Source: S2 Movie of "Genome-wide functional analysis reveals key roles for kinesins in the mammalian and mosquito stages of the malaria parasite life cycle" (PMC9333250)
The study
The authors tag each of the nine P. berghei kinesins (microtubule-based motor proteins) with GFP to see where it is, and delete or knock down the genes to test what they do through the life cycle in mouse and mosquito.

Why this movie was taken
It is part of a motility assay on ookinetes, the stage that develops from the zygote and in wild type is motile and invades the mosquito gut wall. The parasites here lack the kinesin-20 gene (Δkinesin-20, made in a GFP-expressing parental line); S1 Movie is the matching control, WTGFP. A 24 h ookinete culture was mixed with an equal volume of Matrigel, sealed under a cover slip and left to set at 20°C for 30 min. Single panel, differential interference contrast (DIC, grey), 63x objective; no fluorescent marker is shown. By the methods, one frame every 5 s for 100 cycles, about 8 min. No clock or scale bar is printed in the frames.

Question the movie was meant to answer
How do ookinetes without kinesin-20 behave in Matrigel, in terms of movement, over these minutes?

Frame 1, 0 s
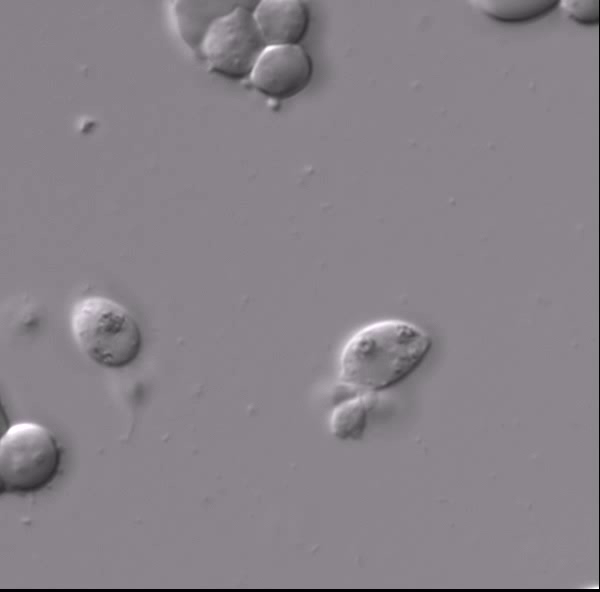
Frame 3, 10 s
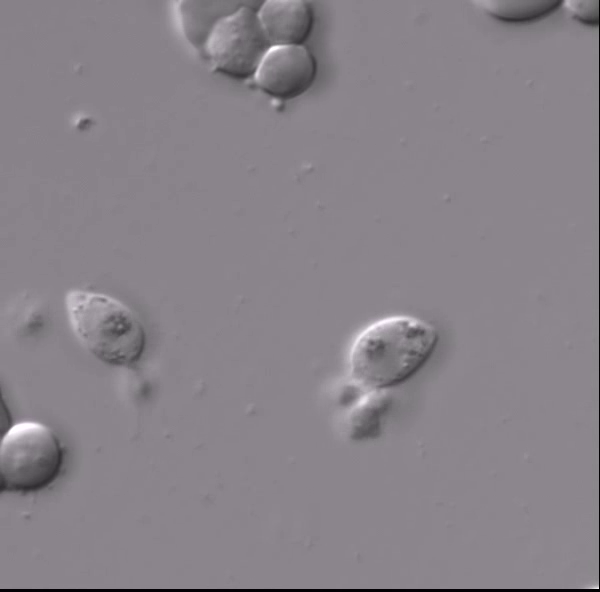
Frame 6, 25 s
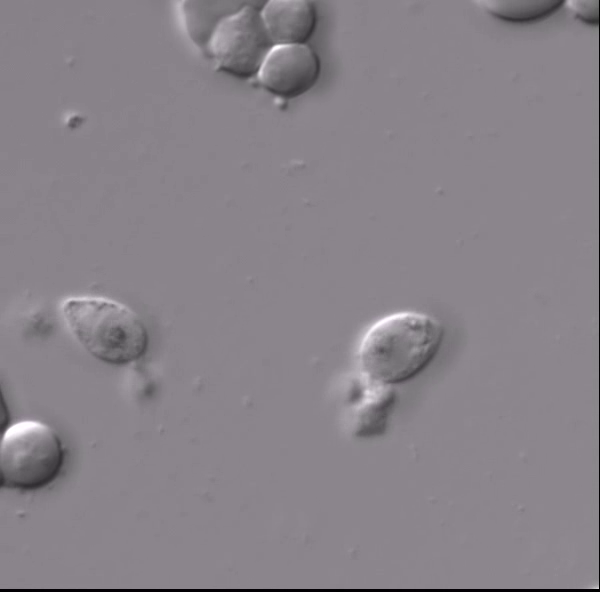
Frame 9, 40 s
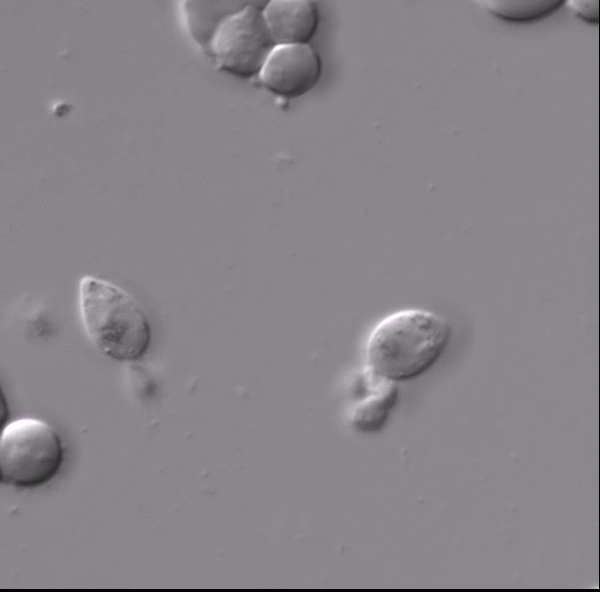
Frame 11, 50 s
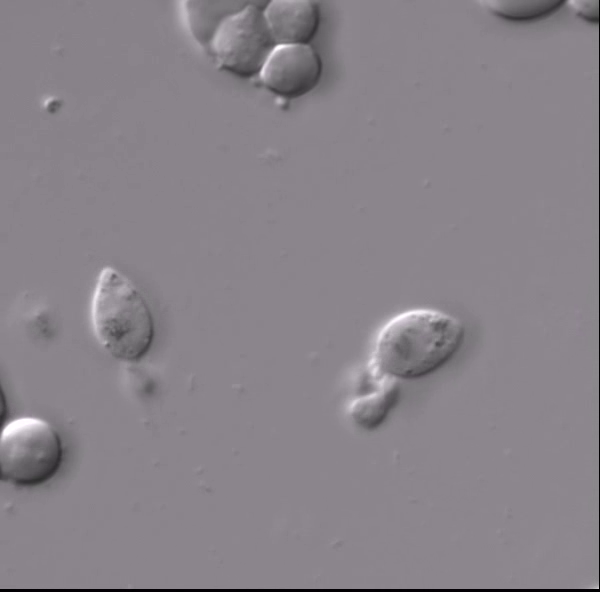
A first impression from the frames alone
Rolling repeats about every 400 s at a similar pace, whether or not the cell travels. The pigment is a natural fiducial. At 0 s a rear and a front cluster lie toward one flank. The rear cluster blurs to a shadow by about 40-85 s, lies sharp along the opposite flank at 155-225 s, crosses the body in focus at 240-325 s, and by 380-410 s the two-cluster view is back with similar spacing. The sequence then restarts: the rear cluster loosens at 420-450 s and is a blurred shadow again by 465-495 s. The blurring takes a comparable time in both laps, yet the first lap began with about 9 µm of advance by 130 s and the second with almost none. Inference: circumferential motor output stays roughly steady while its axial component or the surface grip comes and goes. The constant spacing supports a rigid roll over organelles moving inside the cell. The notes describe about one turn but not the start of a second lap.

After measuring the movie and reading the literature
One "sessile" mutant ookinete keeps rolling while stalled
One malaria ookinete lacking kinesin-20, shown in its paper as non-moving, crept forward about 6-7 µm and rolled about one full turn around its long axis in 8 minutes, and it kept rolling while it stopped and slipped back, though not at a steady pace.

The tests that would prove a motor cause (actin inhibition, z-stacks, more cells, a trackable control) are absent. What follows rests on 1 of 2 mutant cells and about one turn.

Ookinetes normally glide on a corkscrew path, pushed by an actin-myosin motor under the cell surface. Without kinesin-20 they stay short and bulbous, and the source paper calls them sessile, with zero percent motile. This movie supplied its example panels.

I followed the cell with the larger trailing cluster by fitting an ellipse to its edge and reading its pigment in the cell's own frame. The rear clump crosses the body as a blurred shadow, turns sharp on the lower flank, crosses back in focus, reaches the upper flank and fades again. While the blurred clump moves down, sharp front granules move up. Opposite motion on opposite faces is what a rolling body gives and focus drift does not. One sine fits with a period of 456 s; early views recur at 410-460 s. The movie holds only 374-393 degrees of roll, so "repeats" is too strong.

Rolling without forward travel holds in this cell. It advanced about 80 pixels in 130 s, stopped, slipped back about 20, then partly recovered. By the Fig 3D bar that is 6-7 µm, less than the 9 µm claimed but hardly sessile. Roll ran at about 0.75 degrees per second in advance and 0.7 during stop and slip-back. Front granules disagree on equality, moving faster during slip-back; both measures say roll did not slow. A steady pace fails: about 1.5 degrees per second at 330-405 s, then at most 0.4, so the second lap seems to start more slowly, in a blurred stretch that is weakly measured.

The best explanation is a working gliding motor in a badly shaped cell. This is inferred. Constant output and intermittent grip are guesses, and unwinding of the trailing sac or gel recoil could contribute. The neighbouring cell turns at most partly and was not measured; wild-type roll could not be tracked.

The paper does not report this, but the kind is known. Moon and colleagues found that round pdeδ ookinetes rotate on the spot with little forward motion; wild type completes a helix in 1.6 min. What is left as new is one cell of another mutant seen going from advance to stall with roll continuing, which qualifies the "sessile" label for that cell. Fast z-stacks of many mutant cells, with and without cytochalasin D, would test it.

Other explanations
1. Organelles streaming inside a non-rotating cell. For: pigment can move. Against: rear and front clusters and small granules share one pattern, with opposite motion on opposite faces and return of the pattern. About 5%.
2. Focus drift only. For: blurring is part of the evidence. Against: the cluster moves laterally about 30-35 px while the outline stays in focus, and nearby red cells do not cycle. About 2%.
3. Passive turning by gel flow, settling or unwinding of the trailing sac. For: landmarks shift about 10-15 px early, the sac rearranges during slip-back, and no inhibitor was used. Against: turning stays one-directional through advance and slip-back, and red cells do not turn. About 13%; the slip-back itself may be elastic recoil.
4. Roll tied to axial travel (fixed micrometres per turn). For: local traction could be hidden by a stuck tip or gel slippage. Against: roll continues, no slower, while axial displacement is negative. About 10%.
5. Truly constant roll with tracking error. For: one sine fits to 2.3 px rms and sub-window periods lie within 427-473 s. Against: piecewise rates differ several fold beyond bootstrap ranges in 4 of 4 tracker settings, though shading and cluster shape are not modelled. About 15%.

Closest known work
PMC2742896 (Moon 2009; passages read), the nearest: P. berghei pdeδ ookinetes in Matrigel, forward and rotational speed measured separately (turns × circumference). Forward speed falls and rotation rises as cells become rounder; round cells rotate rapidly on the spot; microtubules run near-transversely. Same: rotation outlasts forward gliding in misshapen ookinetes. Left as new: a different mutant, and within one cell the passage from advance to stall to slip-back with roll continuing. Differs: their values are 10 min averages over many cells.
PMC4286792 (Kan 2014; passages read): WT helical period 1.6 min, pitch 12.6 µm; IMC1h-KO loses helical motion; cites Vlachou 2004 for stationary rotation in ookinetes. Same: rotation is part of normal gliding. Differs: about 7.5 min per turn here, no kinesin mutant.
PMC3434153 (PPKL; passages read): misshapen mutant that scarcely moves, with slight flexing; no rolling in the passages returned.
PMC3402405 (IMC1h; searched): no passage on rotation returned.
PMC8033522 (gel elasticity; searched): helical tracks in sporozoites; not this.
PMC6760768 (OMD; abstract only): stretching without productive motility.

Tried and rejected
Threshold segmentation merged body and trailing sac; replaced by an oriented ellipse fit to the DIC edge. Plain frame-to-frame correlation was pinned near zero by static DIC shading; repeated with the temporal mean removed and rear and front regions split. Front-granule flow came out faster during slip-back than advance; it counts against an equal rate, but shading and taper bias it, so I claim only that roll does not slow when travel stops. Full-view matching confuses near-face and far-face passages (false matches near 310-320 s), so it only brackets the period. WT timing was not used: S1 has 200 frames and its Fig 3D panels do not fit 5 s per frame (inference). A shared roll direction of cells 1 and 2 looked possible, but focal depth cannot settle it. One figure crop missed the scale bar.

